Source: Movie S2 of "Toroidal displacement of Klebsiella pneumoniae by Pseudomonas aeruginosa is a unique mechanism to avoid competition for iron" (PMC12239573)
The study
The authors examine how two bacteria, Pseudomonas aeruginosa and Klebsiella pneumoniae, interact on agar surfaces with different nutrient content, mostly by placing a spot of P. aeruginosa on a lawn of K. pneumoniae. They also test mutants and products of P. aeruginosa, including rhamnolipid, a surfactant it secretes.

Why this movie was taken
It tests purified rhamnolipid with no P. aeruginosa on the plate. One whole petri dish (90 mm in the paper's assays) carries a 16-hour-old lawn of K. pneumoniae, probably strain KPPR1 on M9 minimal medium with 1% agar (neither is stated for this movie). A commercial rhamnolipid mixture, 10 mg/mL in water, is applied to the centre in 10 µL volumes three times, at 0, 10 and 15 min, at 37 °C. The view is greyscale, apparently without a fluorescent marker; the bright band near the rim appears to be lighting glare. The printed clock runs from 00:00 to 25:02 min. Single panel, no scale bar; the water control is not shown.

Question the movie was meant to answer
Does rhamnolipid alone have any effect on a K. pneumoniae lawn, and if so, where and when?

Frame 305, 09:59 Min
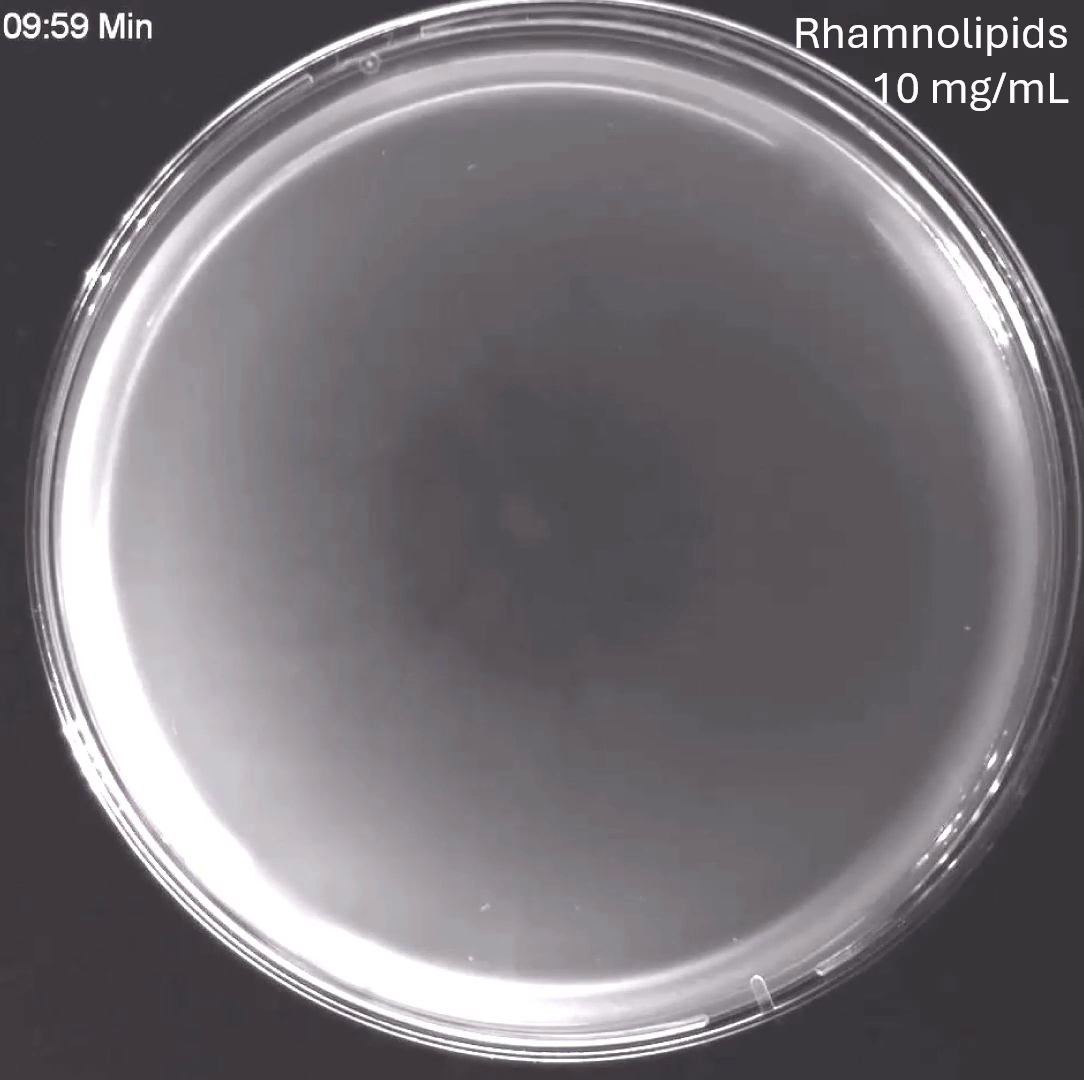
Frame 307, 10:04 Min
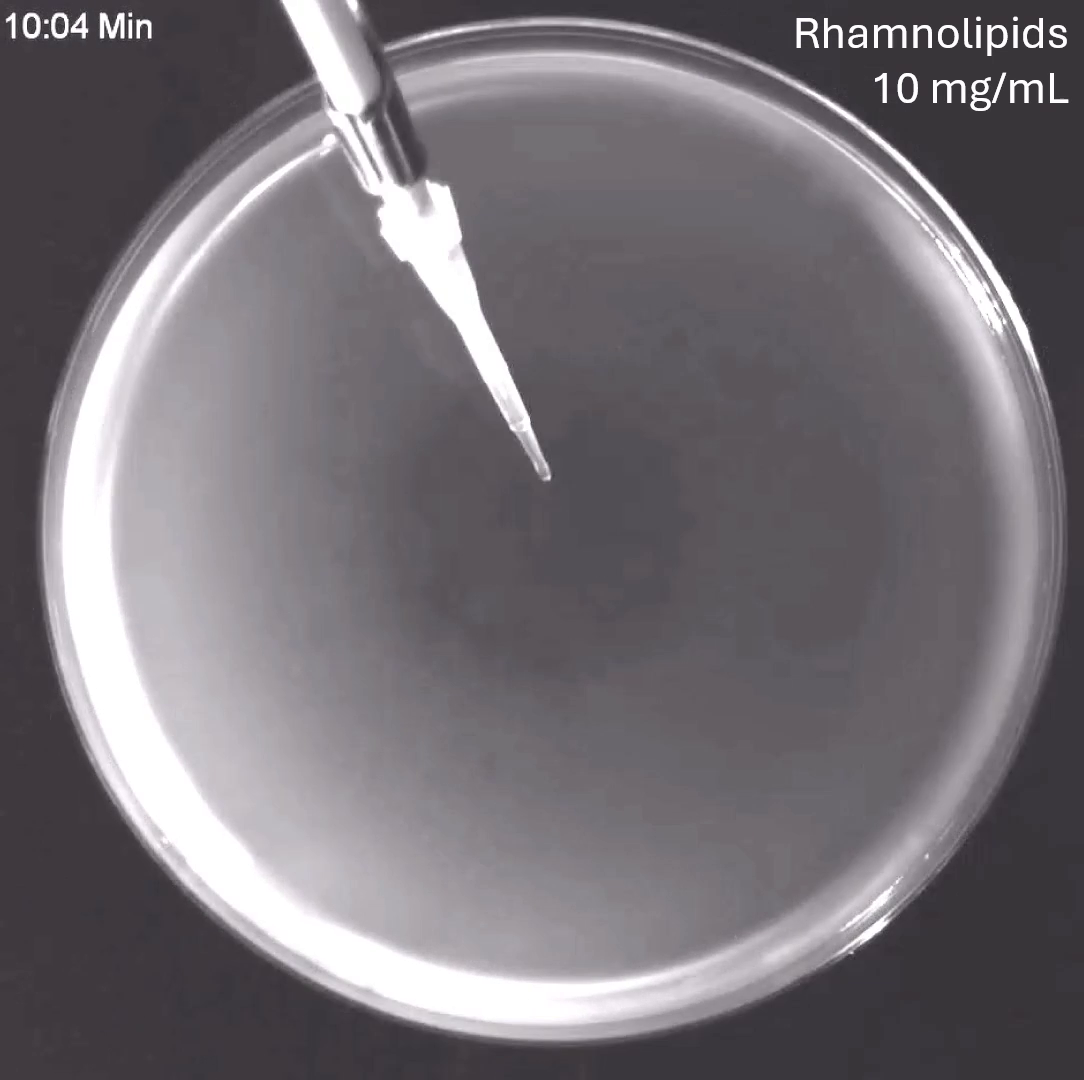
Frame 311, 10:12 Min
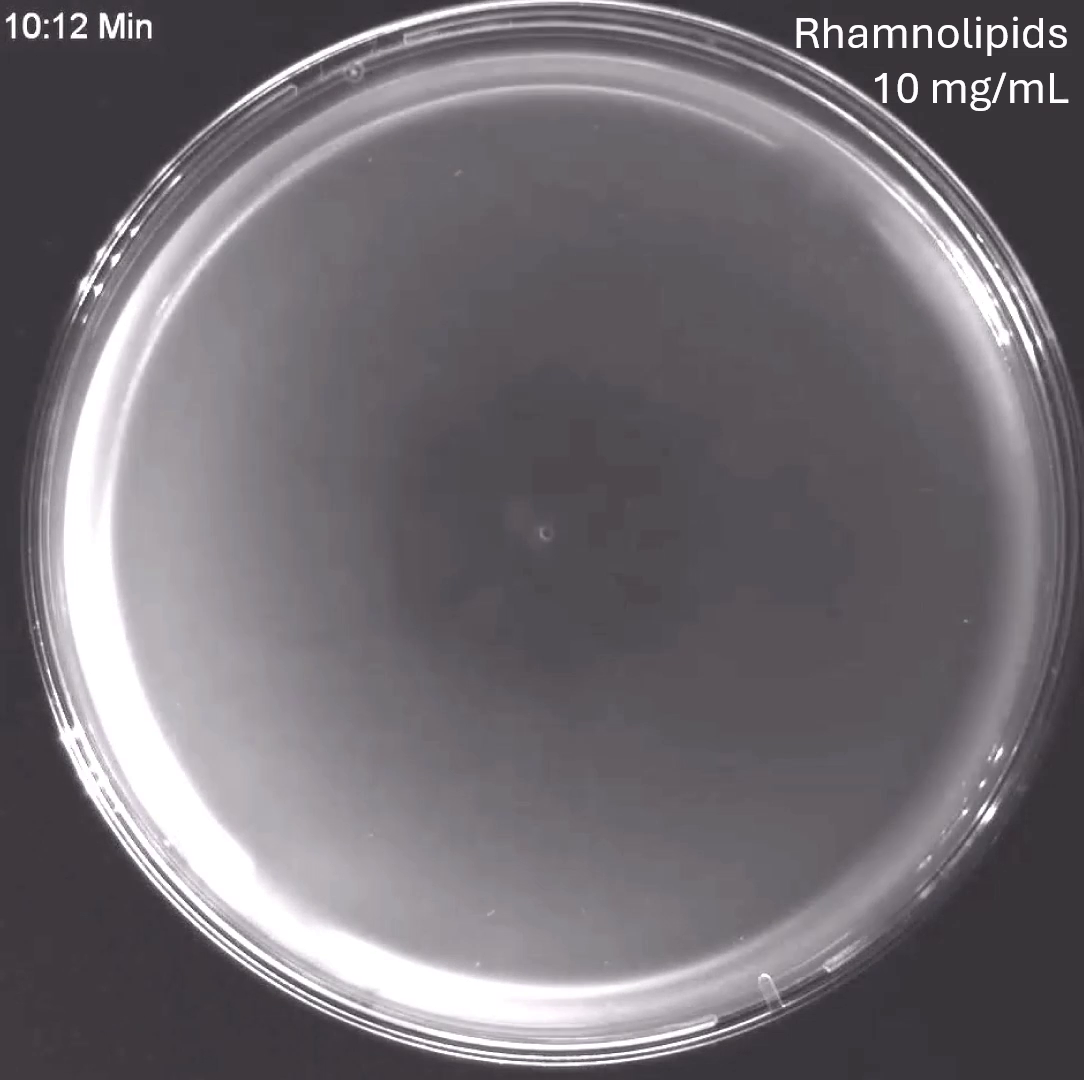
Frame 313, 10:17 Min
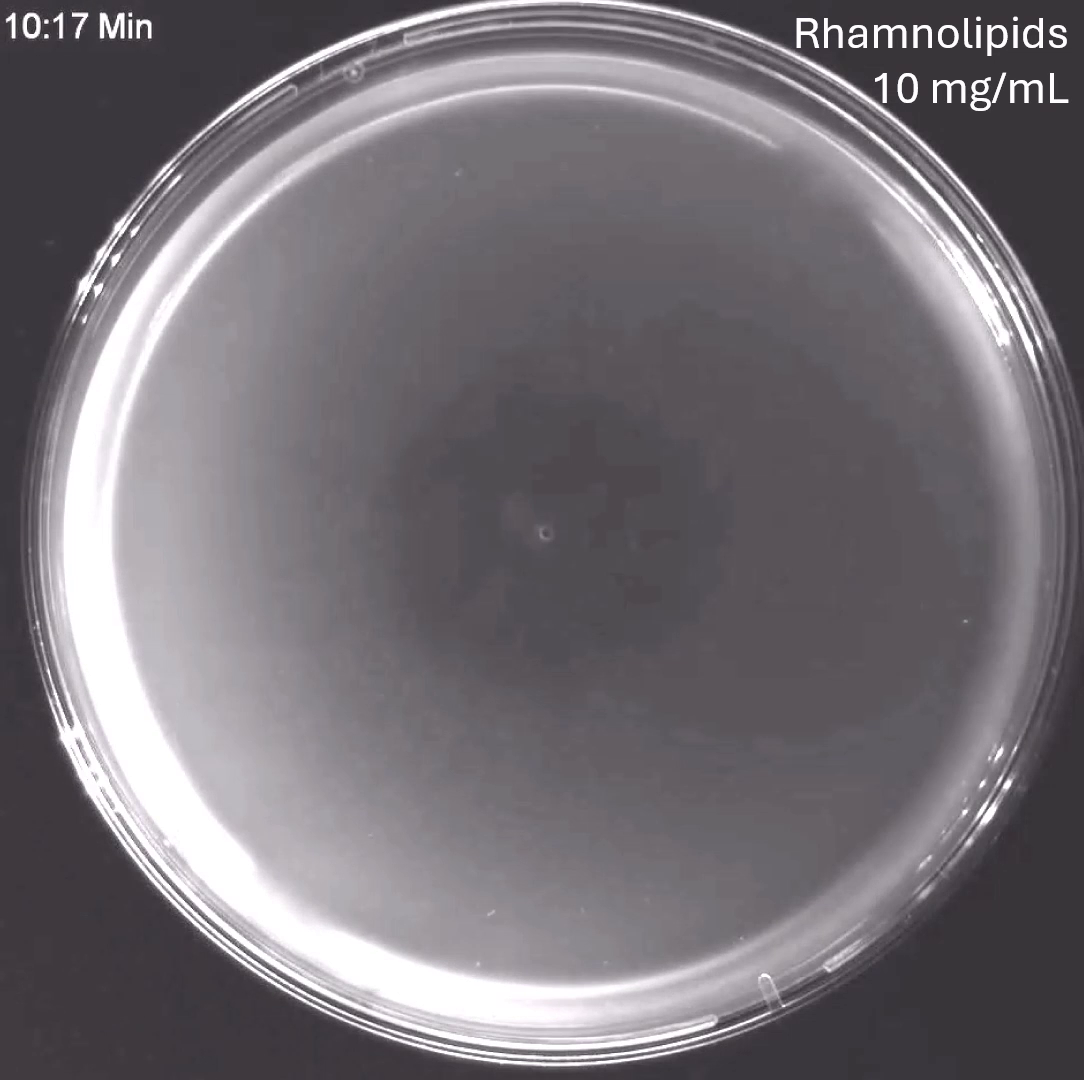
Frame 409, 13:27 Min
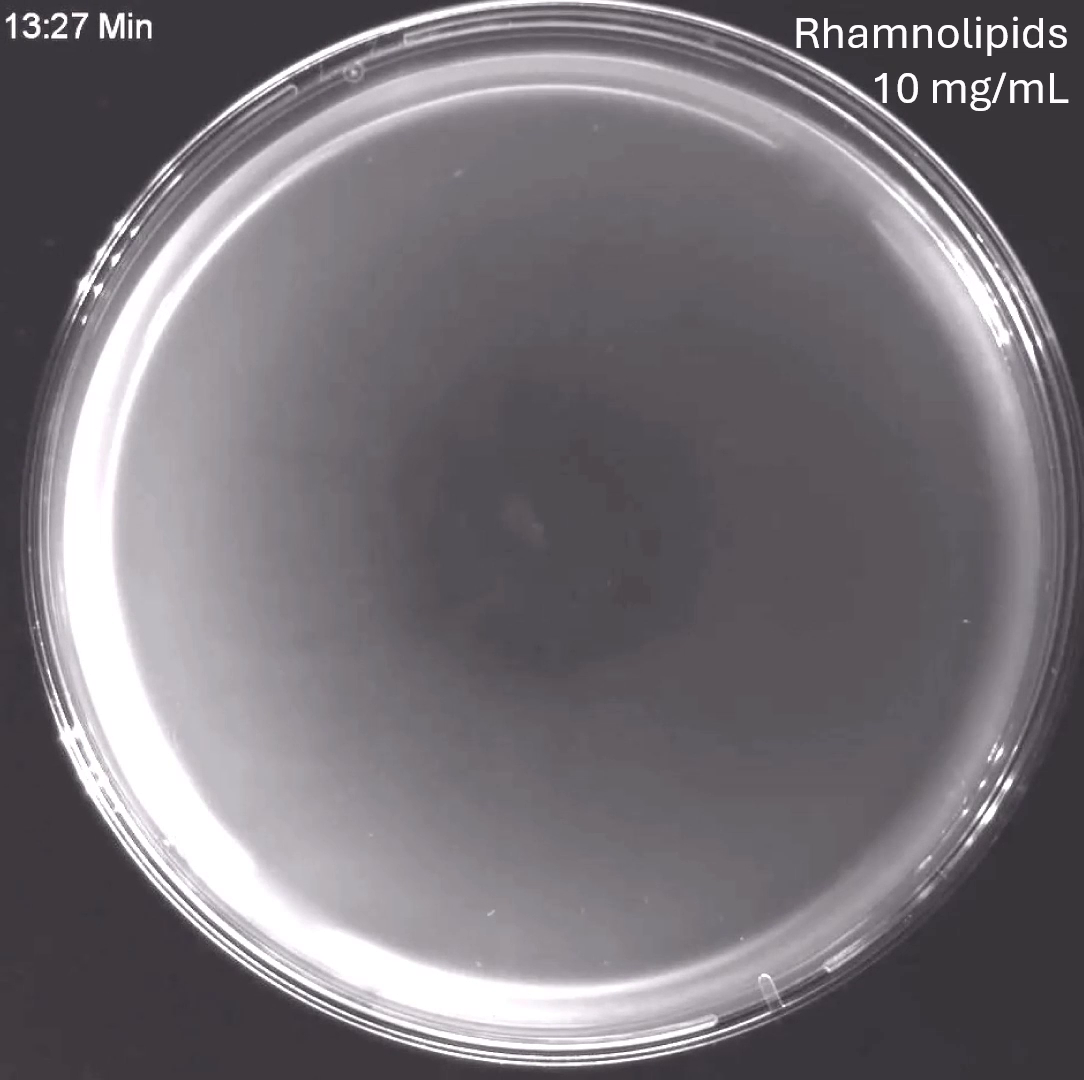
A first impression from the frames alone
Equal doses act non-additively: burst, no advance, then a delayed restart, as if a pinned edge is loaded and then released. Seen: dose one opens a zone that settles near 27 mm, dose two adds no lasting width, and dose three restarts the margin after roughly 50 s, far more slowly than the first fingers. The notes explain dose two by a weakened surface-tension gradient, but that alone does not predict that the third identical dose should succeed. Inference: the edge of the wet zone may be pinned at the intact capsule-rich lawn. Dose two would then replace absorbed liquid and raise film depth or surfactant without crossing a threshold, and dose three would cross it. The intervals were about 10 and 5.5 min, so less soaking-in before dose three could contribute. Off-centre placement is a simpler rival.

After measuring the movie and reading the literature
Third drop's restart mostly reflects where it landed
On one plate, after a first drop of bacterial surfactant cleared a patch in a Klebsiella lawn, a second drop barely widened it and a third widened it mainly on the side where it landed about 2 mm off-centre, although the third drop also reached further than its position alone seems to explain.

The tests that would settle the cause (centred replicates, a water substitute, film depth, equal intervals) cannot be run: this is one plate and one event per dose.

Rhamnolipid is a surfactant that P. aeruginosa secretes. Three nominally equal drops were put on a Klebsiella lawn. The first reader saw the second fail and the third succeed, and suggested a pinned edge that was loaded, then released.

The sequence is largely real. Dose one opened a zone by fingering to 22 mm within a minute; it crept to 27.9 mm by ten minutes and was still moving. Dose two added about 0.2 mm of radius in five minutes, though darkening continued just inside the edge. After dose three the zone grew from 28.3 to 32.2 mm. The dose-two 'burst' rests on weak contrast across a lid change. The delay before restart is known only as 20 to 80 seconds, because the video refreshes fully about once a minute.

The first reader did not measure direction. The third drop landed about 2.2 mm lower-left of the second, and most growth was there: 3.7 mm lower-left against 0.6 mm above. The zone's fitted centre moved to within 5 px of the third drop. Over 22 of 24 directions, advance follows starting distance from that drop (r = -0.95, partly built in by the shared starting margin); false drops in other directions do worse. Release of the whole edge does not predict this: the eight directions furthest from the drop had not advanced by frame 639, and growth slowed smoothly.

Placement seems not to be everything. In 3 of 3 near-matched directions, dose three started slightly further from the margin yet gained 18-30 px where dose two gained 4-9. A shifted disc of the old reach predicts a third of the final mean gain. Against this, there is no excess beyond 166 px, and one dose-two direction reads +22.7 px, probably a bad fit. The glare ring marking each drop lasted about 10-15 seconds, 90 seconds, then over nine minutes. I infer that later drops drain slowly into an already wetted patch; that is untested. Shorter interval, unequal volume, slight tilt and a local threshold remain possible.

The paper reports only that repeated spotting displaces the lawn, with end-point diameters. Movie S1 contains no doses. Searches found surfactant-driven flow models and swarm repulsion, no repeated-dose result.

If a centred third dose on a level plate adds no more than the second, the finding reduces to drop placement.

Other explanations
1. Pinned edge loaded by dose 2 and released by dose 3 (first reader): about 15% as a local threshold, under 10% as release of the whole edge. For: larger gain at similar distance; delayed start. Against: directions more than about 166 px from drop 3 did not move by frame 639 (8 directions, bin means -0.4 and -2.6 px); motion smooth and slowing. Needed test, film depth: not possible.
2. Placement only, fixed reach: about 20%. For: re-centring, direction test, r = -0.95. Against: fitted reach 174 px (frame 639) to 183 px (757) against 161; 3 of 3 near-matched directions gained more.
3. Plate tilt: about 15% as contributor. For: dose 1's late creep was greater lower-left (126.7 to 154.7 px) than up (140.3 to 159.2) over frames 63-303. Against: the excess also appears lower-right (29-59 deg); dose 2 shows little drift. Plate level not recorded.
4. Shorter interval (about 10 against 5.5 min): about 35% as contributor; fully confounded with dose order.
5. Unequal delivered volume: about 20%; nominally 10 µL, not measurable here.
6. Compression, lighting or lid: explains the apparent jump at frame 517 and probably dose 2's 'burst'; does not explain a 2.1 mm advance within one lid position without drift.

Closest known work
Nearest opened: PMC12239573 (source; passages, Fig 4 and legends read): the same assay, end point only. Left as new: the per-dose time course, the one-sided advance, and the larger reach of dose 3 on one plate.
PMC10540860 (passages read): review of Marangoni and pressure-driven flow in P. aeruginosa swarms; mechanism family, no repeated drops on a passive lawn in the passages. PMC10327653 (passages read): surfactant flow tracked in living swarms. PMC10540625 (passages read): rhamnolipid separates P. aeruginosa and S. aureus; compounds spotted in 6 µL drops against swarms, no successive equal doses seen. PMC12671094 (abstract passages read): rhamnolipid added to the medium reduces swarming; prior surfactant changes later spreading, but another assay. PMC12632270 (passages read): swashing inhibited by surfactants; different driver. PMC6491038 (search listing only, not opened): thin-film theory of spreading swarms and biofilms. No repeated-dose result found in 10 or fewer searches, so absence is weak evidence.

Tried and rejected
Delay of 50 s from raw frames: rejected, codec refresh about every 60 s. Twelve-sector fits with quadratic background: unstable at low contrast; replaced by ratio to frame 11-13 with 24 directions. Lid-off comparison of frames 473 and 477: unusable, hand glare and re-exposure. Fixed-radius (161 px) disc round drop 3: insufficient (rms 11.6 px at frame 639; 19.5 at 757), though it fits as well as any radius at frame 547 (5.5 px). Discs round drops 1, 2 or an opposite decoy: poor (best rms 18.8-22.3 px at frame 639). Collapse of drop 2's glare at about 11:40 causing an immediate margin step: none seen.

